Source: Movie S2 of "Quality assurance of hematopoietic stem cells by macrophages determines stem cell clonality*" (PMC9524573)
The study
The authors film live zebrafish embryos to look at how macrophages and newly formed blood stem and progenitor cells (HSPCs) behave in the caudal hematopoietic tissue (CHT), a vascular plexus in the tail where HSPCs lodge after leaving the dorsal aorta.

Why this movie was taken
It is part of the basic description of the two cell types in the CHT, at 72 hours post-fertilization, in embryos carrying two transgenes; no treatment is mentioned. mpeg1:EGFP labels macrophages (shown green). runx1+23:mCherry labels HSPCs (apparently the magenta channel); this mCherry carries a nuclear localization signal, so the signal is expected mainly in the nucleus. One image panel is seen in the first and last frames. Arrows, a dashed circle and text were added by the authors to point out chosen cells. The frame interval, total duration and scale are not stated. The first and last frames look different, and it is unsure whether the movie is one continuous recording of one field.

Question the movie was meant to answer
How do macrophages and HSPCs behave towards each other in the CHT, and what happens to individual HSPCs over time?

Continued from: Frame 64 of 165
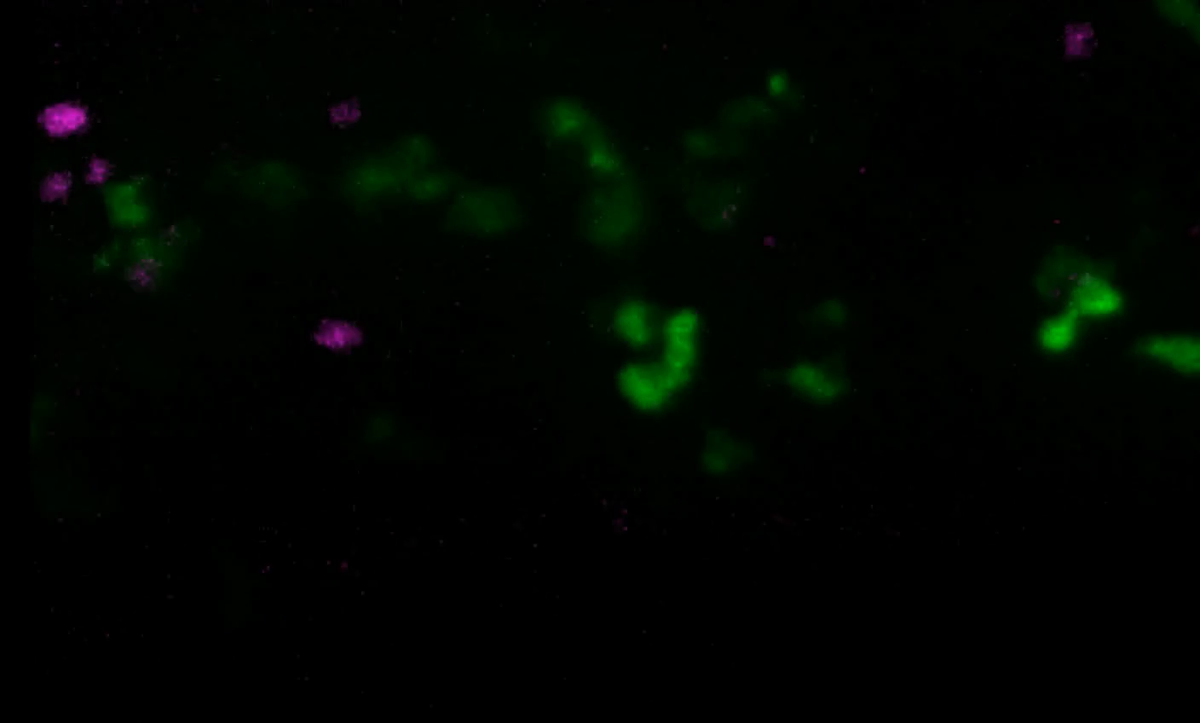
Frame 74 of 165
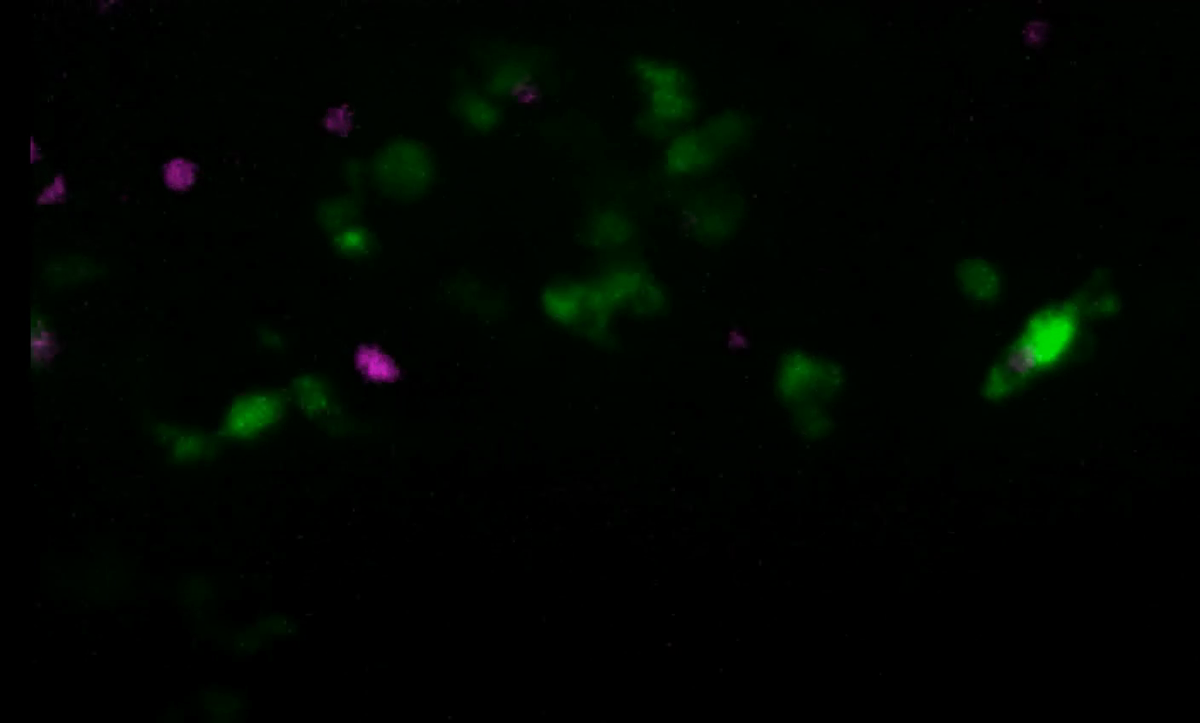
The gripping macrophage now behaves as if carrying internal cargo. A dim mCherry patch becomes distinct again, first beside a curved EGFP body, then within a near-complete ring, then kept inside as the cell stretches arms from both ends and shortens into a spindle. The patch keeps a steady size and holds about a third of the original signal through every shape, so a sizeable remnant persists, best explained by a phagosome still holding nuclear material. Its earlier disappearance was therefore partly a change of depth. Another macrophage briefly joins alongside, so continued identity is likely rather than certain.

Among the lodged HSPCs, the putative second uptake weakens. The faint remnant disappears, while whole nuclei become visible nearby, one touching a passing macrophage; the same cell could have moved or refocused. That touched nucleus stays intact after the macrophage leaves.

Elsewhere, the central macrophages separate, round up and spread again without a clear HSPC target. A macrophage enters and crawls toward the bright isolated HSPC, which shifts by roughly one nuclear width but remains whole, with no clear engagement.

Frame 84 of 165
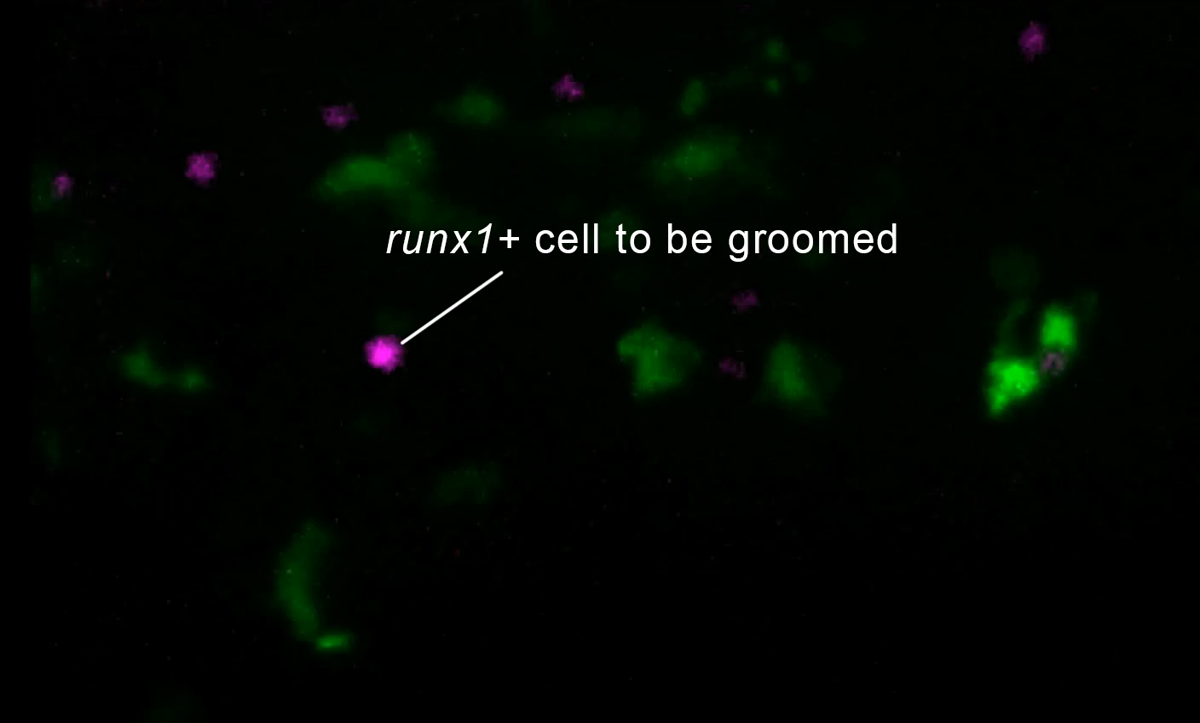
The bright isolated HSPC, which the authors now mark as "to be groomed", is not yet held by any macrophage. One macrophage lies close against it at the start, apparently touching, backs off at the next recorded time point and is gone by the one after; the movie then dwells on each time point, so the quiet stretch is shorter than it looks. The HSPC's nucleus stays bright and whole, shifting only slightly, so this pass is surveillance at most. Grooming, described in other work as a macrophage sampling a small portion of HSPC material without killing the cell (PMC12012832), has still to be shown.

The macrophage carrying the "doomed" HSPC keeps its mCherry remnant while rounding up, then stretches into two lobes joined by a thin arch. The remnant ends between them, less fully enclosed by EGFP. A phagosome pushed aside by the reshaping body would explain this, though incomplete enclosure remains possible, and breakdown is evidently slow.

Elsewhere, two dim HSPCs persist between two reshaping macrophages without uptake. In the lodged row, one faint nucleus disappears where a macrophage spreads, but masking or loss of focus explains this equally well.

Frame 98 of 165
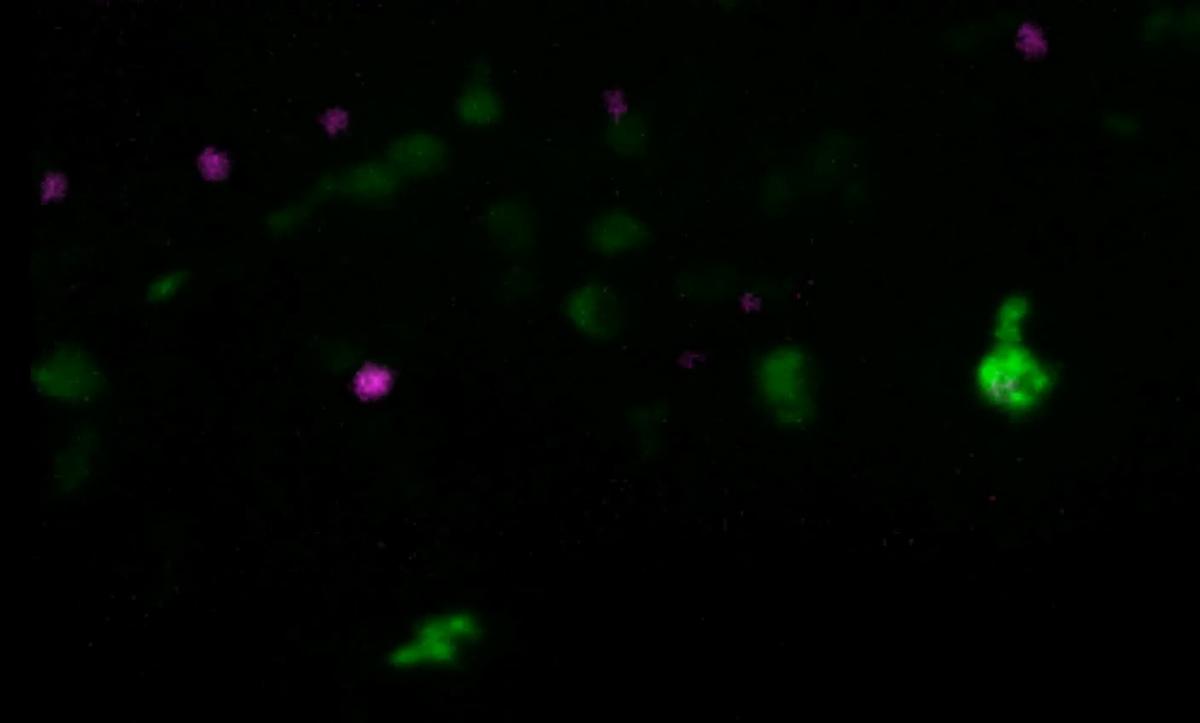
The macrophage carrying the "doomed" HSPC now appears to hold it fully inside. The mCherry remnant, last seen between two lobes, first stays at the base of a branched body, then is surrounded by EGFP as the macrophage gathers into a rounded cell with one arm. The remnant travels with the body through each change of shape, as a phagosome would, so incomplete enclosure now looks less likely. Its mCherry does not fall further over this stretch, so breakdown has paused at about a third of the original signal. The movie replays these few time points, so the reshaping happens once, not twice.

Between the two central macrophages, one stretches across the lower dim HSPC toward its neighbour, then apparently withdraws and rounds up. That HSPC survives but shifts by more than a nuclear width in the same general direction, perhaps dragged by adhesion or pushed.

The nucleus of the HSPC "to be groomed" shrinks to about half its area for one frame, with faint EGFP beside it, and is then full-sized again, so it probably moved in depth; grooming has not visibly begun. In the lodged row, another HSPC shifts and ends against a dim macrophage, still whole.

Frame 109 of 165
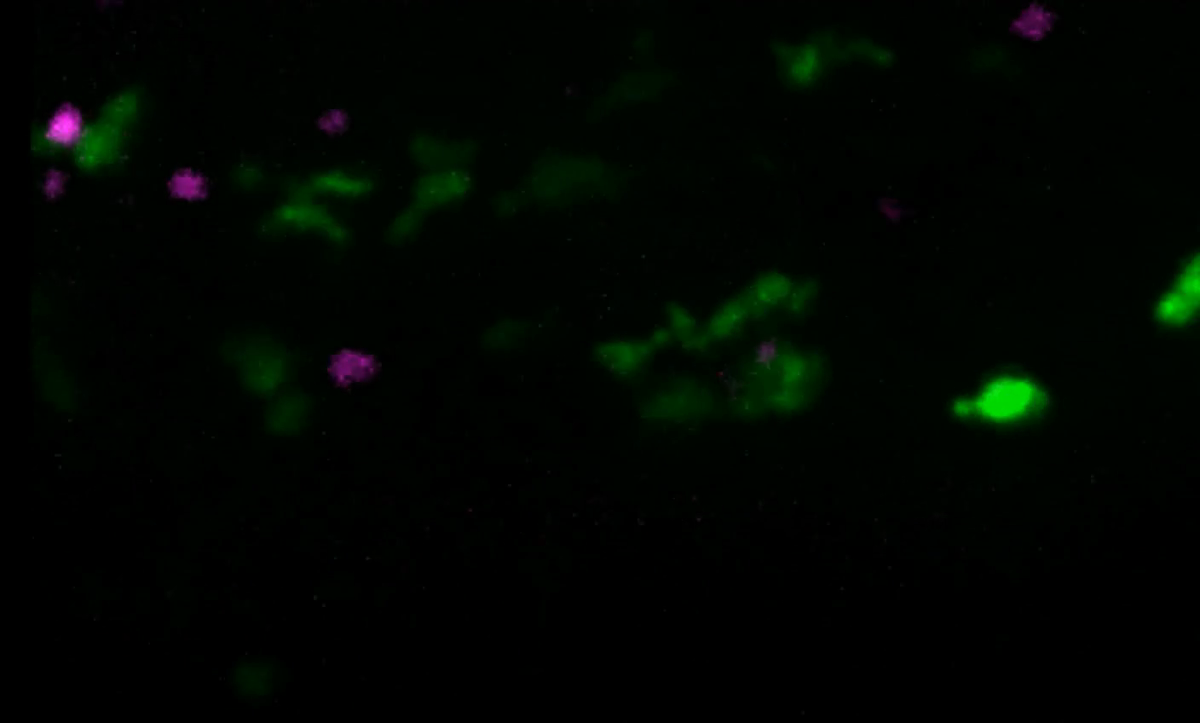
A macrophage now engages the HSPC marked "to be groomed" and lets it go, the opposite outcome to the "doomed" cell. A macrophage presses against this HSPC, whose nucleus flattens along the contact, then lies across it so that mCherry and EGFP overlap. It next rounds up beside the nucleus, stays in apparent contact for a few frames, and leaves. The HSPC remains whole and slightly shifted; its brightness fluctuates from frame to frame, dim at the end, without a steady loss, and no mCherry is clear in any macrophage nearby. This contact is probably surface inspection through adhesion; removal of membrane or cytoplasm would escape a nuclear reporter.

The macrophage carrying the "doomed" HSPC loses its mCherry within about three frames, after a long plateau. A patchy, dim hollow marks the cargo's place for two frames, then the cell compacts into a round body whose mCherry is no higher than in macrophages without cargo. This fits late phagosomal digestion, the step that completes the killing.

In the lodged row, a bright HSPC enters with a macrophage overlapping and then flanking it, perhaps another engagement. One central dim HSPC now overlaps a macrophage, but a single view cannot establish uptake.

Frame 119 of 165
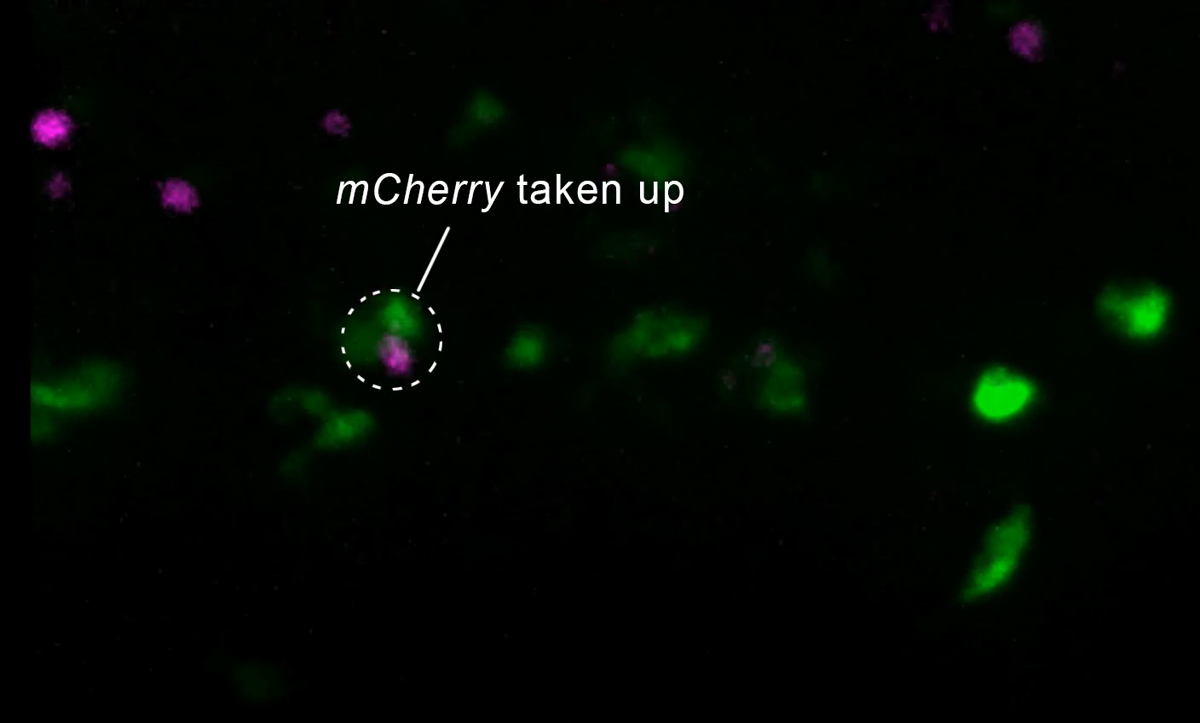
The HSPC marked "to be groomed" is engaged again, so its earlier release was not the end of the encounter. Its nucleus first compacts and turns briefly dim and patchy with little EGFP over it, then is overlapped by mpeg1:EGFP as a macrophage arrives. It soon reappears bright and whole beside that macrophage, so the patchiness was probably a change of depth rather than breakup or masking. The nucleus then vanishes for one frame while macrophages lie close by, and reappears against one of them, elongated and about a third dimmer but nearly full-sized, before a macrophage overlaps it.

The authors read this as "mCherry taken up". Grooming would mean the macrophage removes part of a living HSPC, but no separate piece is seen yet and the nucleus is still one body. Whole-cell uptake therefore remains possible.

In the lodged row, the macrophage flanking the bright HSPC withdraws, leaving it whole. The macrophage that took in the "doomed" HSPC retracts its arm and sits rounded and nearly motionless with no mCherry above background, consistent with finished digestion.

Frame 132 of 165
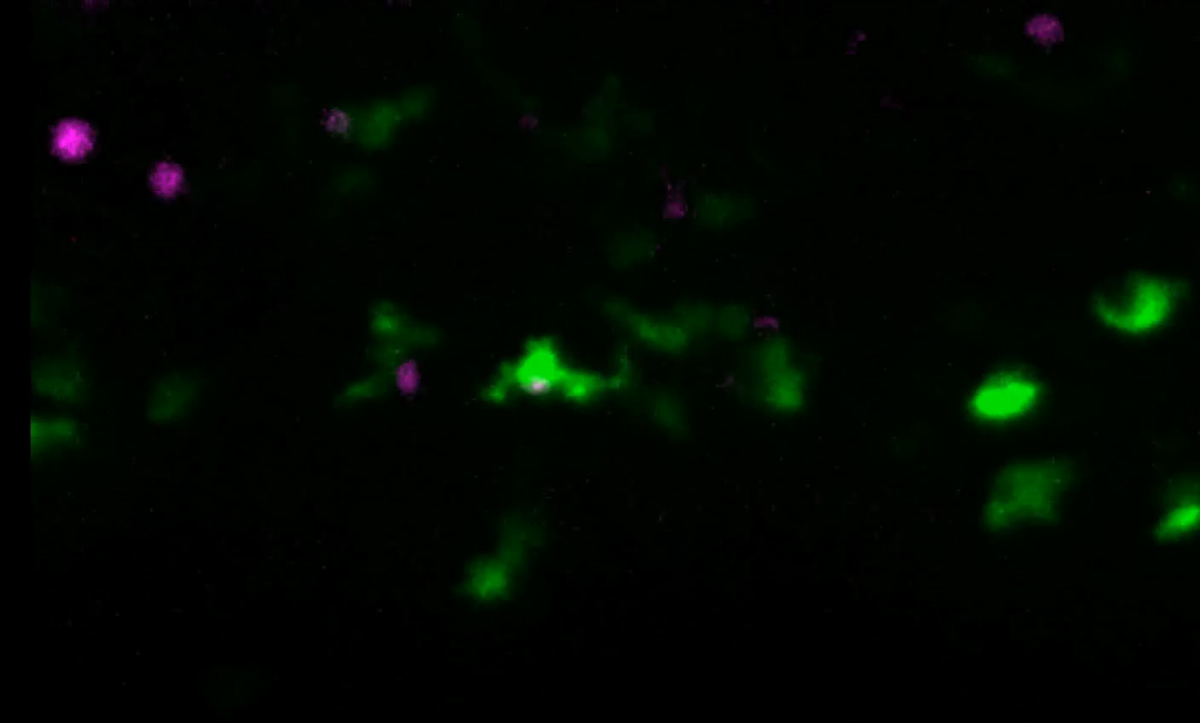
The macrophage appears to have taken a small piece of the HSPC marked "to be groomed" and left the cell itself alive. At one time point, which the movie holds still, mCherry lies in two places over the macrophage: a larger patch, probably the HSPC nucleus, and a separate small spot. They then part. The HSPC reappears bright, round and whole, with as much mCherry as before, while the macrophage stretches away and then branches, carrying a small mCherry spot through both shapes as internal cargo would travel. This makes my earlier alternative of whole-cell uptake unlikely, though the pinching-off itself is not seen. The spot covers about a quarter to a third of the nucleus's area and is about as bright, which dilute cytoplasmic mCherry would not easily give; concentrated cytoplasmic reporter or a piece of nuclear material are both possible. Why the macrophage stops at a bite is not shown.

The HSPC is not left alone: dimmer EGFP still flanks it, and its nucleus ends smaller and narrower, through squeezing or focus.

In the lodged row, another macrophage comes against a dim HSPC, which persists, so this is only contact so far.

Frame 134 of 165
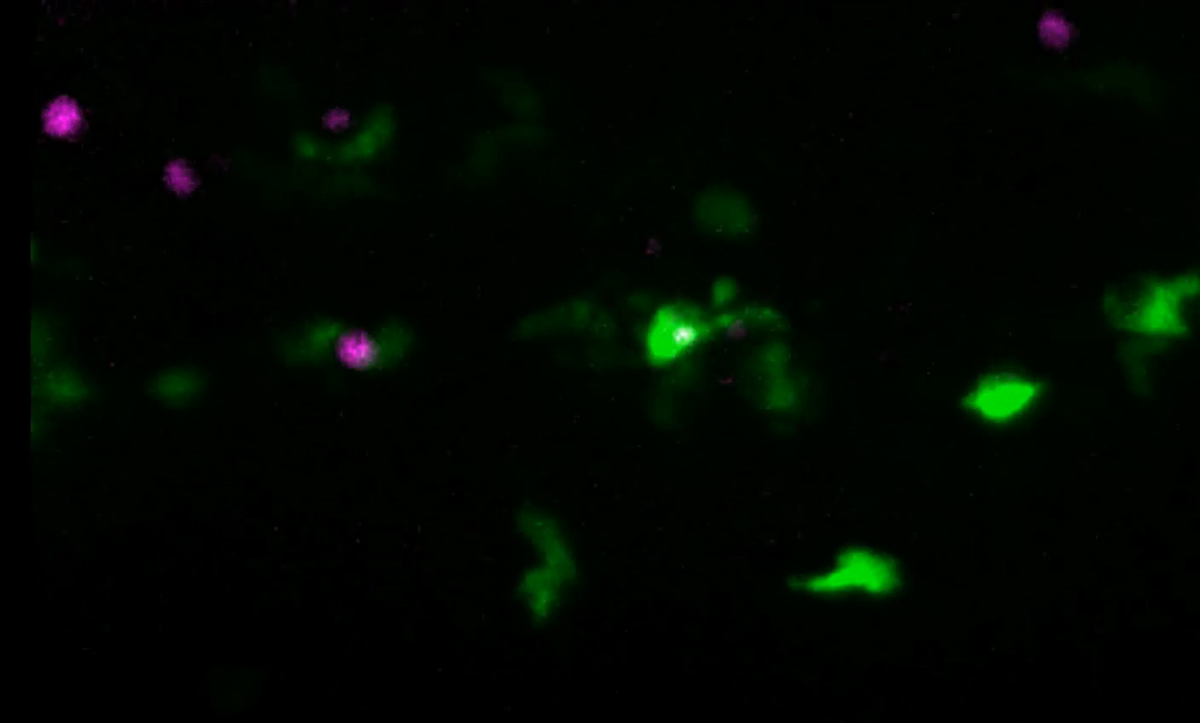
The macrophage is carrying its bite of HSPC away, which strengthens the case for grooming. It pulls in its branches, gathers into a compact body and moves toward the central macrophages, more than doubling its distance from the donor HSPC. The small mCherry spot goes with it, first at the edge between this body and a dimmer EGFP mass, then overlapping the body itself. This fits cargo in a phagosome shifting as the cell reshapes, though the neighbouring macrophage's border is unclear.

The groomed HSPC stays alive by appearance: its nucleus is round and bright again, so its earlier narrowing was temporary squeezing or focus, not damage. It has shifted by about one nuclear width and now has dim EGFP on two sides, so one or two other macrophages still inspect it without visible uptake.

In the lodged row, a macrophage curves beneath the dim HSPC, which remains whole. Farther off, another macrophage, probably the one previously nearer the edge, crawls inward with a narrow leading process.

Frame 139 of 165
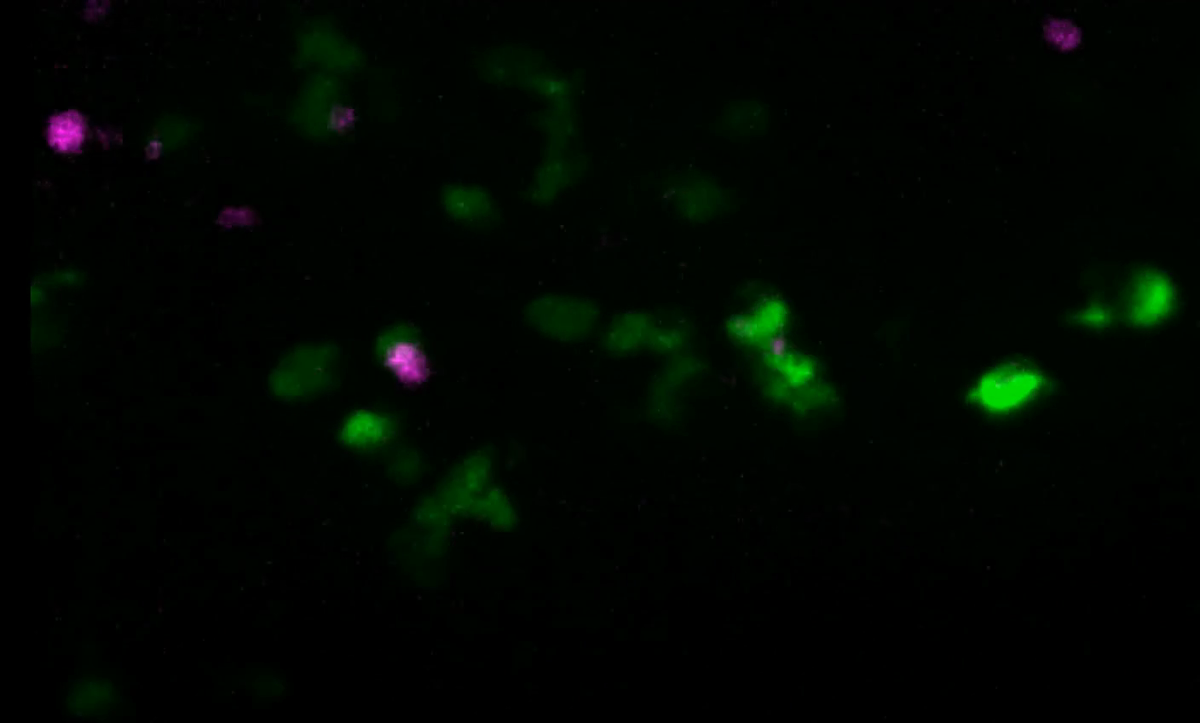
The macrophage carrying the HSPC piece keeps its cargo while it switches from compact to stretched. It curls around the small mCherry spot, elongates, branches and extends into a lobed chain, and the same spot can be followed in every frame, ending between two lobes, as a phagosome would. A second, dimmer mCherry body stays almost still near it; the macrophage stretches over this body and moves on, leaving only a faint signal where it lay, so passing over it is not evidence of a second meal. The spot is smaller and dimmer at the end, from digestion or a change of depth.

The groomed HSPC is still being inspected, not consumed. EGFP overlaps it, slides off, then caps one side; its nucleus moves by about one width early, then holds, bright and whole.

In the lodged row, one HSPC fades and a dim, elongated nucleus appears nearby, probably the same cell displaced or partly out of focus. The dim HSPC beside the curved macrophage persists as that macrophage spreads past it.

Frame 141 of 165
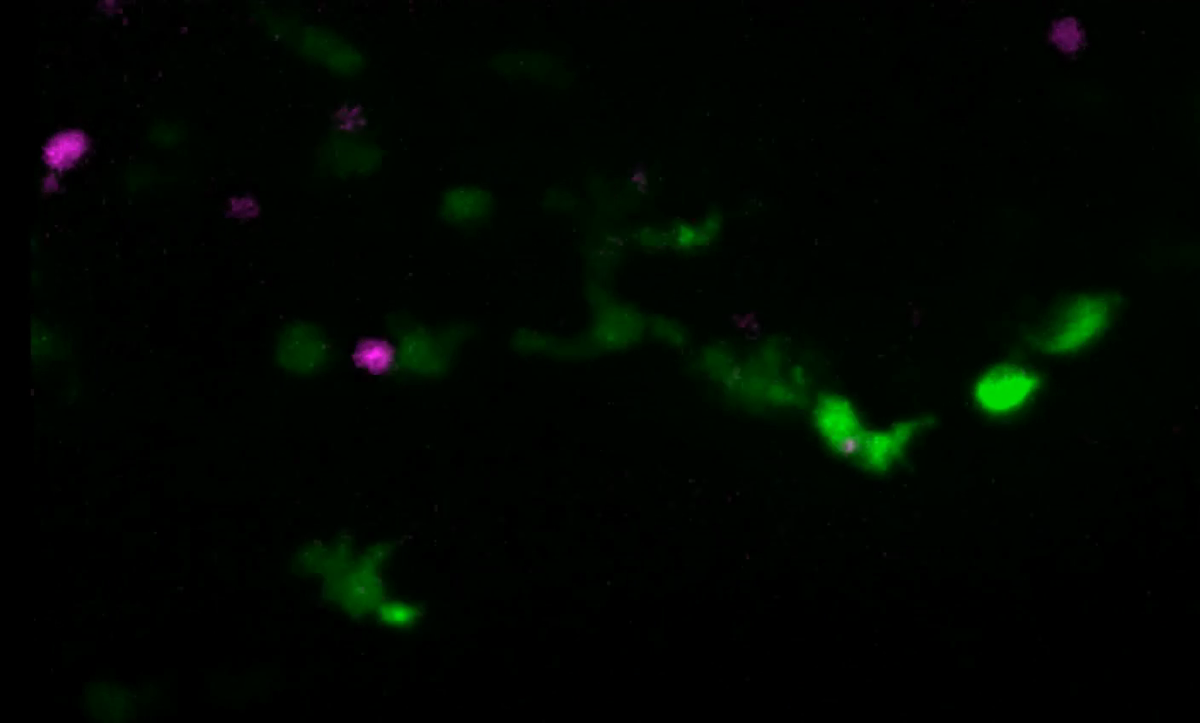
The macrophage carrying the HSPC piece crawls farther from its donor with its cargo, the best evidence yet that the bite is internal. It gathers, then bends into two lobes with a thin leading process, while the compact mCherry spot travels several spot widths with it, as a phagosome would, without further dimming. A faint mCherry patch stays behind, where the upper lobe had been; it is the separate dim body the macrophage had crossed, never eaten.

The groomed HSPC remains bright and whole. It shifts by about one nuclear width, then sits between two dim macrophages as the capping EGFP spreads to its side: handling without visible uptake.

In the lodged row, EGFP moves off a dim HSPC, leaving it visible. A small mCherry body appears beside the bright HSPC, perhaps a neighbour entering focus. Far away, a macrophage curls around a dark hollow, then straightens beside the rounded macrophage that took in the "doomed" HSPC. That cell has stayed rounded in one place since its cargo faded, perhaps resting after a large meal.

